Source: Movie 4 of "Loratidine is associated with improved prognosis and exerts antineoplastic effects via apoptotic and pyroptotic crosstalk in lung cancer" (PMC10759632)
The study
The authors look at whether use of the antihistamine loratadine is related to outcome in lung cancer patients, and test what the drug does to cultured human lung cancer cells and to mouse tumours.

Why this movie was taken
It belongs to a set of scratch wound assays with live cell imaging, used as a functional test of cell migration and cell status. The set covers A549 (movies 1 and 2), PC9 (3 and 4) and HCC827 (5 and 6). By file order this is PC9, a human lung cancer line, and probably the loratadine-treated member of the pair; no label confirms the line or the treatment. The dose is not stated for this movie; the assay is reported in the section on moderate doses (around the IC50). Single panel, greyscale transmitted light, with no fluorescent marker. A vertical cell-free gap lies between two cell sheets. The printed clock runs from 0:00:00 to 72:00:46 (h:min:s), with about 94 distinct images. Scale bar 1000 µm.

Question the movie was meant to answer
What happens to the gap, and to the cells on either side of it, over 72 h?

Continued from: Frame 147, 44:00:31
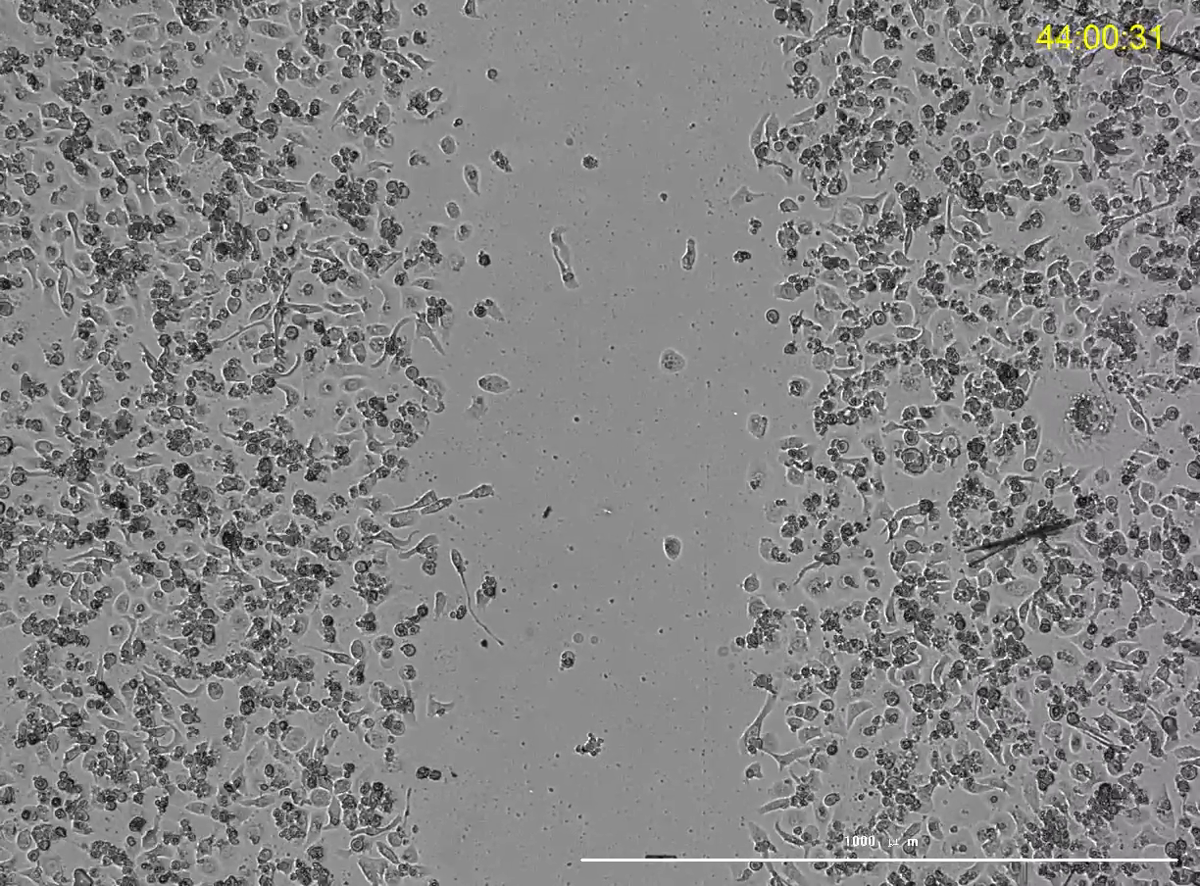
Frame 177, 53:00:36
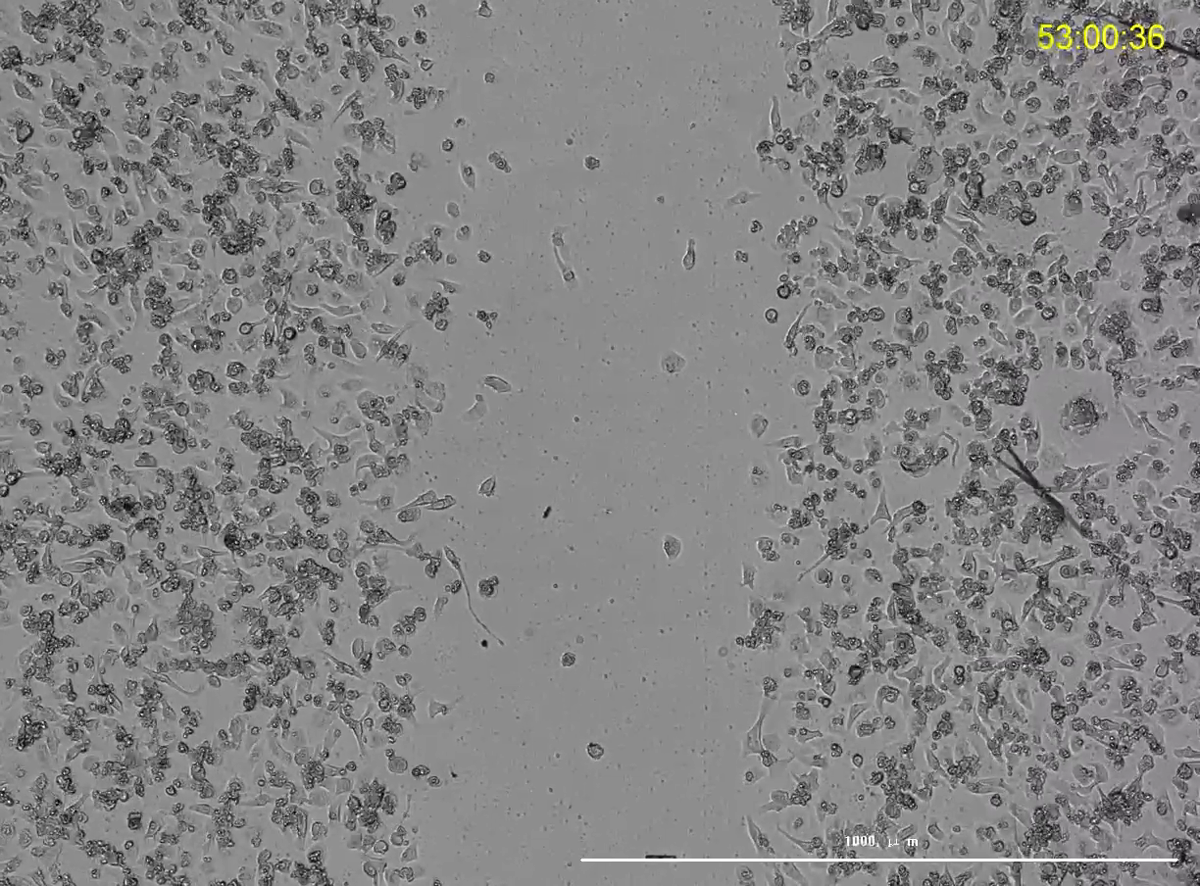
The sheets are still losing cells and contacts, with no recovery of closure: the gap remains about 600 µm wide, and bare ground grows between the clumps, most clearly in the left sheet. More rounded cells show thick, dark rims by 50-53 h. They could be swelling after membrane failure, as in secondary necrosis, or lifting off the plastic, though a slight focus shift may exaggerate the rims.

The left finger does not rejoin. Its separated tip cell draws in its tail by 48-49 h and becomes a compact, pointed body that stays put, while the cells behind bunch into a short cluster. Losing its follower does not free the leader to migrate, so contact was probably not what held it back; weak traction or poor health fits better. The fragmented cell in the lower gap condenses by 45-46 h and stays a small remnant, supporting death. Some survivors still spread: a spindle appears along the right margin by 48 h, and a three-pointed cell holds its place in the sheet. The giant cell's vesicles draw into a compact, rounded mass by 53 h, resembling the earlier reversible clustering, so this need not mean death.

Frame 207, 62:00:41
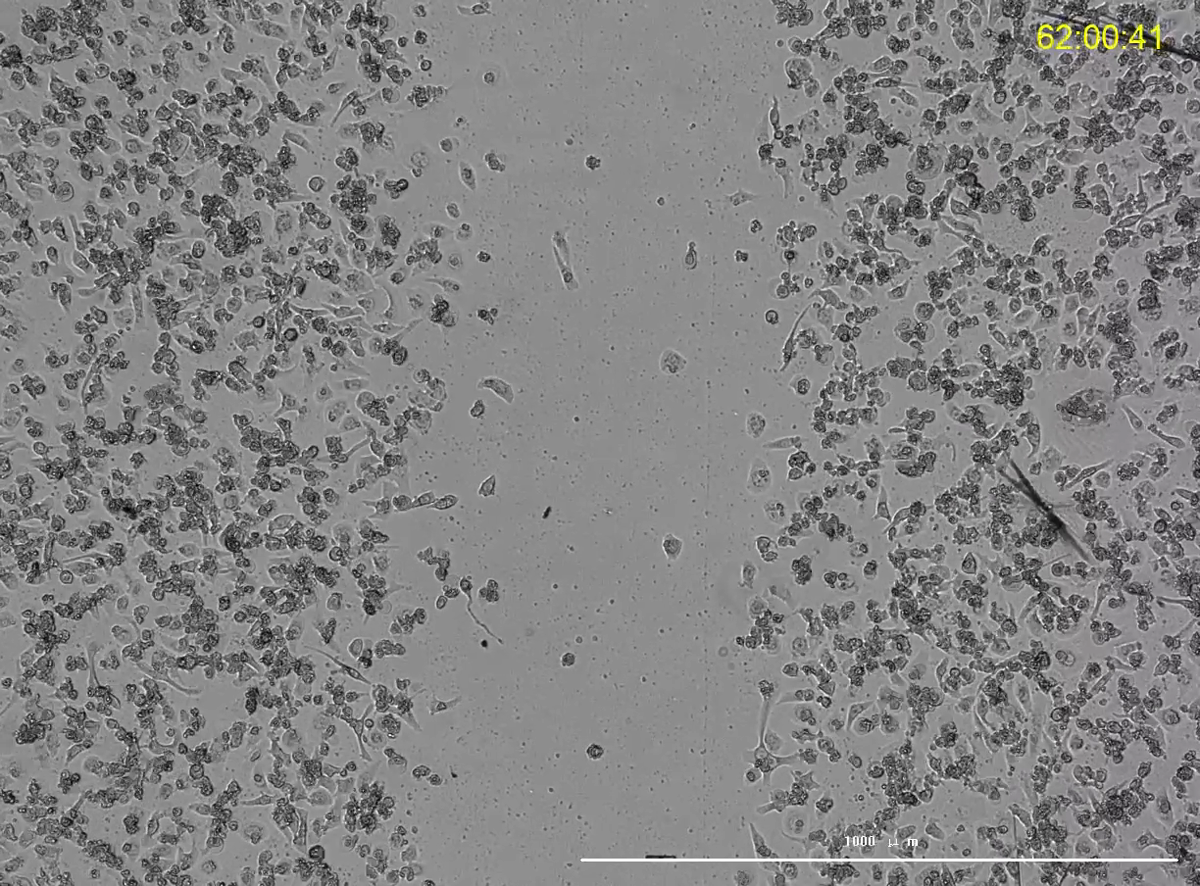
The survivors are losing spread area, and closure has failed to recover: the gap is still about 600 µm wide, and much of both sheets is now rounded, granular cells in clumps with a minority of flat or spindle cells between them. The long spindle beside the left sheet shortens from roughly 180 to 120 µm, almost all by 57 h, as its body shrinks to a small knob and slides back toward the far tip, which stays anchored. Its rear adhesions have probably released and its cortex contracted, perhaps on the way to death. A spread cell near the same margin also rounds into a compact, dark body between 59 and 62 h. Yet a small gap cell near the right margin becomes star-shaped, so some cells still extend protrusions.

The giant cell's vesicle mass stays compact until about 57 h, then flattens and elongates by 59-61 h, supporting reversible clustering in a living cell. Thick-rimmed cells are now fewer, so rim thickness was weak evidence for secondary necrosis; loose attachment or focus fits better.

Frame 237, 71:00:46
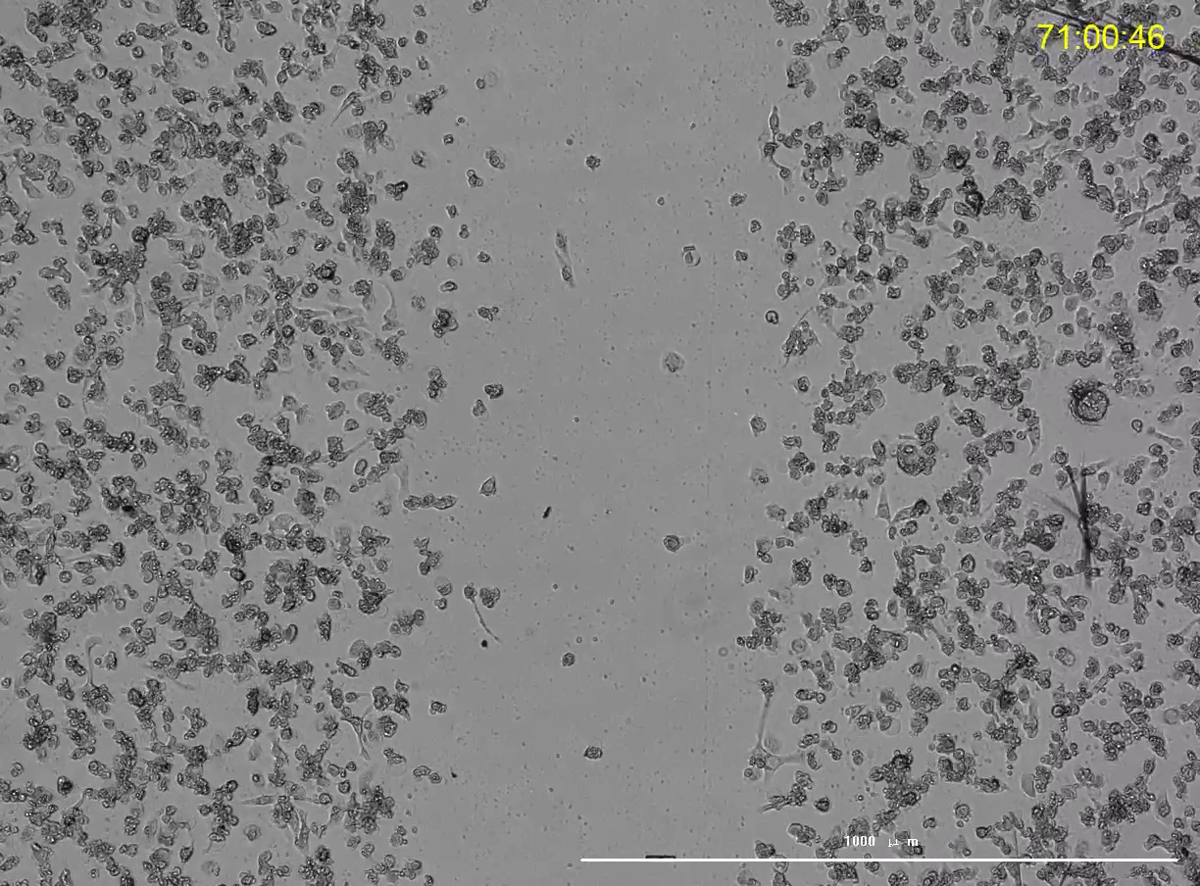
The giant cell, the longest-followed survivor, finally collapses. Its vesicle mass draws in by about 66 h, but the cell body fails abruptly between 67 and 68 h, becoming a dark-rimmed sphere roughly 70 µm across, fringed with small blebs or retraction remnants, and it stays so to 71 h. Unlike the earlier clustering, this involves the whole cell body, so adhesions have probably failed while cortical actomyosin contracted. Death is likely, but 3 h without respreading does not prove it.

Spread cells elsewhere follow. A spindle beside the giant cell rounds up by 70 h, a flattened cell in the gap beside the left sheet becomes a dark, lobed cluster between 70 and 71 h, and the star-shaped cell near the right margin retracts into a small round body, so its protrusions were brief. Each collapse is complete within an hour or two after many hours of stable spreading, as if adhesion is lost past a threshold. A few elongated forms remain, including a long-process cell at the lower right margin. The mid-gap spindle is a linked pair of cells whose bodies have become small and dark, so its kept outline may not mean life. With the gap still about 600 µm wide, too few adherent, polarized cells remain to close it.

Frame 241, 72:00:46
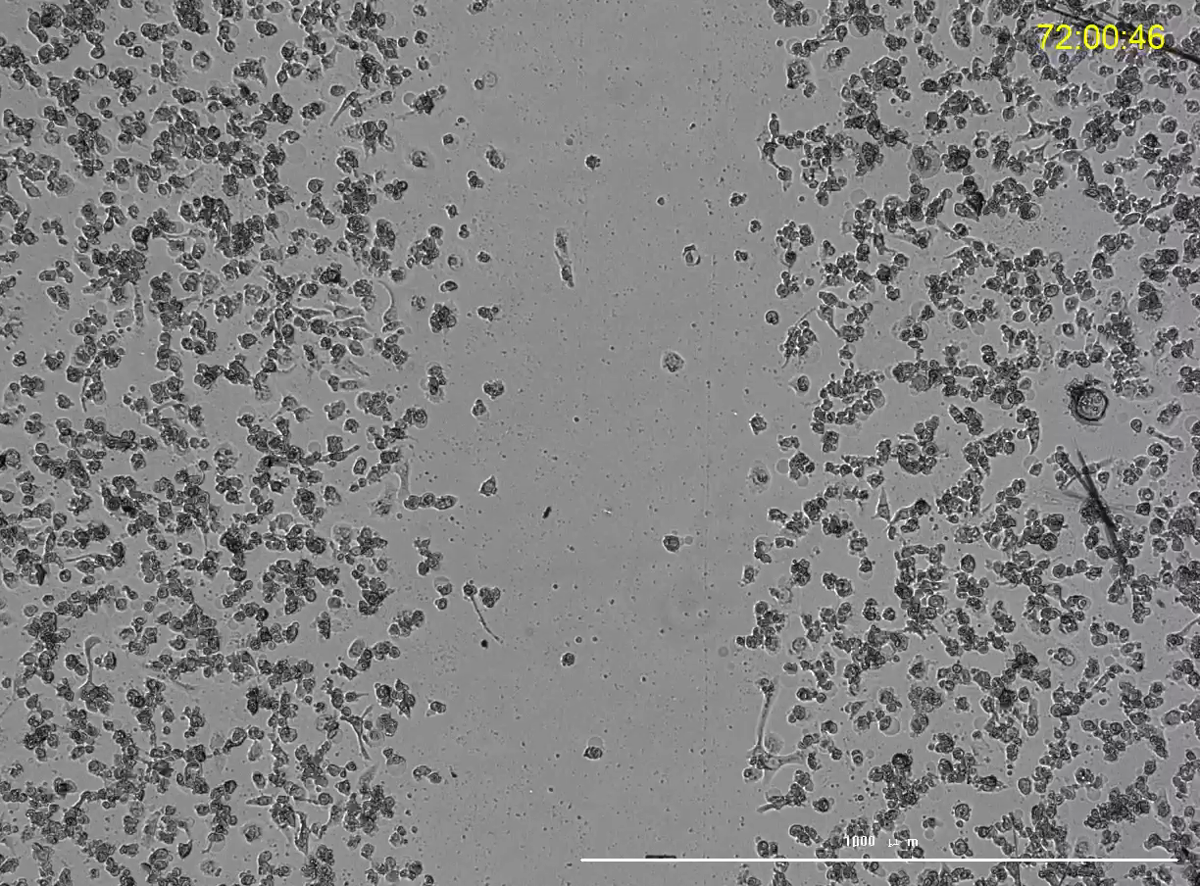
Almost nothing moves in this last hour, so the culture ends with closure failed. The gap is still about 600 µm wide, against roughly 650 µm at the start, and nearly all the narrowing came in the first 9 h. The giant cell remains a dark-rimmed sphere with vesicles inside, now about 4 h without respreading, which makes death more likely but does not prove it. The linked pair in mid-gap and the long-process cell at the lower right margin hold their places without advancing, but the pair's bodies are small and dark, so attachment alone does not show that they live. Flat, elongated cells inside the left margin stand out more, but a focus change probably explains this rather than recovery.

Over 72 h, the main change was probably loss of viable, adherent cells, with migration failing early and cohesion later. The assay therefore cannot show a purely anti-migratory effect. In the companion movie, by file order the untreated PC9 culture, intact sheets keep advancing and narrow a gap of about 775 µm to about 420 µm, so culture and imaging alone are unlikely to explain this failure. Loratadine toxicity fits, if the inferred labels are right; a death marker is still needed.

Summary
An epithelial sheet closes a gap when edge cells protrude and pull attached followers forward, while division offsets losses. Here that system started but was not sustained. At 0 h, two largely healthy, tightly apposed sheets flanked a gap of about 650 µm. By 9 h it had narrowed by 50-60 µm, about 3 µm/h per side, as scattered cells in the gap settled and spread, while rounded and fragmented cells accumulated in the sheets. After that closure stalled near 600 µm. Single cells still stretched, moved and reversed, but no cohesive front followed. By 25-37 h the sheets had opened internal spaces, and dying or detached cells had gathered into clumps. Isolated gap cells rounded, shrank or fragmented at 37-44 h, a short chain of cells at the left margin broke at 43-44 h, and a long-lived giant cell rounded up between 67 and 68 h. By 72 h few spread cells remained. Migration failed early; loss of cohesion and attached cells, probably through death, dominated later.

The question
The movie clearly answers what happened to the gap: it stayed open, narrowing from about 650 to 600 µm, nearly all by 9 h (compare 0, 20 and 72 h). It partly answers what happened to the cells. Intact polygonal sheets became mixtures of rounded clumps and survivors (20, 37 and 53 h), then mostly rounded, granular clumps on bare ground (72 h). That appearance suggests widespread death, but transmitted light cannot confirm it or separate apoptosis from detachment. The companion movie of the pair (file 3, by order the untreated PC9) starts with a wider gap, about 775 µm, narrows it to about 580 µm by 20 h and about 420 µm by 72 h, and keeps its sheets intact. The failure is therefore probably due to what differs between the wells. Loratadine is the likely difference, but line and treatment are inferred from file order and each condition is one field. In other work loratadine at 30 µM raised TUNEL staining and cleaved caspases in PC9 (PMC11819771), which fits the rounding and fragmentation here; the dose in this movie is unknown. The movie cannot isolate a migration defect from cell loss.

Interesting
1. A giant cell with many vesicles outlasted most neighbours, and its vesicles clustered and dispersed before it rounded up between 67 and 68 h. It could be a stress-tolerant polyploid cell with swollen lysosomes; vesicles were there at 0 h, and a vacuolated cell also appears in the companion, so they need not be drug-induced. Survival and reversibility: fairly sure; identity: low confidence. Test with DNA content, LAMP1 and LysoTracker imaging, and nocodazole for microtubule dependence.

2. Beside the left sheet, a spindle's body withdrew while its far tip stayed anchored, stretching it to about 180 µm by 53 h; the body then shrank back toward the tip, leaving a long process at 72 h. Tip adhesions may turn over too slowly for useful migration. Behaviour: quite sure; mechanism: a guess. Test with live paxillin and actin reporters and focal adhesion kinase or ROCK inhibition.

3. Two touching round cells in the upper gap spread by 3-6 h and stayed linked and almost in place to 72 h, while other gap cells rounded up. Their bodies became small and dark from about 44 h while thin processes kept the outline, so they may be tolerant survivors or dead cells left stuck down. Persistence: quite sure; viability: uncertain. Test with single-cell tracking, caspase-3/7 and membrane-integrity dyes, and regrowth after washout.

4. Dark needle-like bundles enter the field from about 10-17 h. Similar needles lengthen in file 2, the A549 movie that also fails to close, and are not evident in the views checked of files 1, 3 and 5, where the gap narrows, or of file 6. They could be precipitated drug, which would make the dissolved dose uncertain. Needles: sure; identity: a guess. Test with cell-free wells and Raman microscopy.

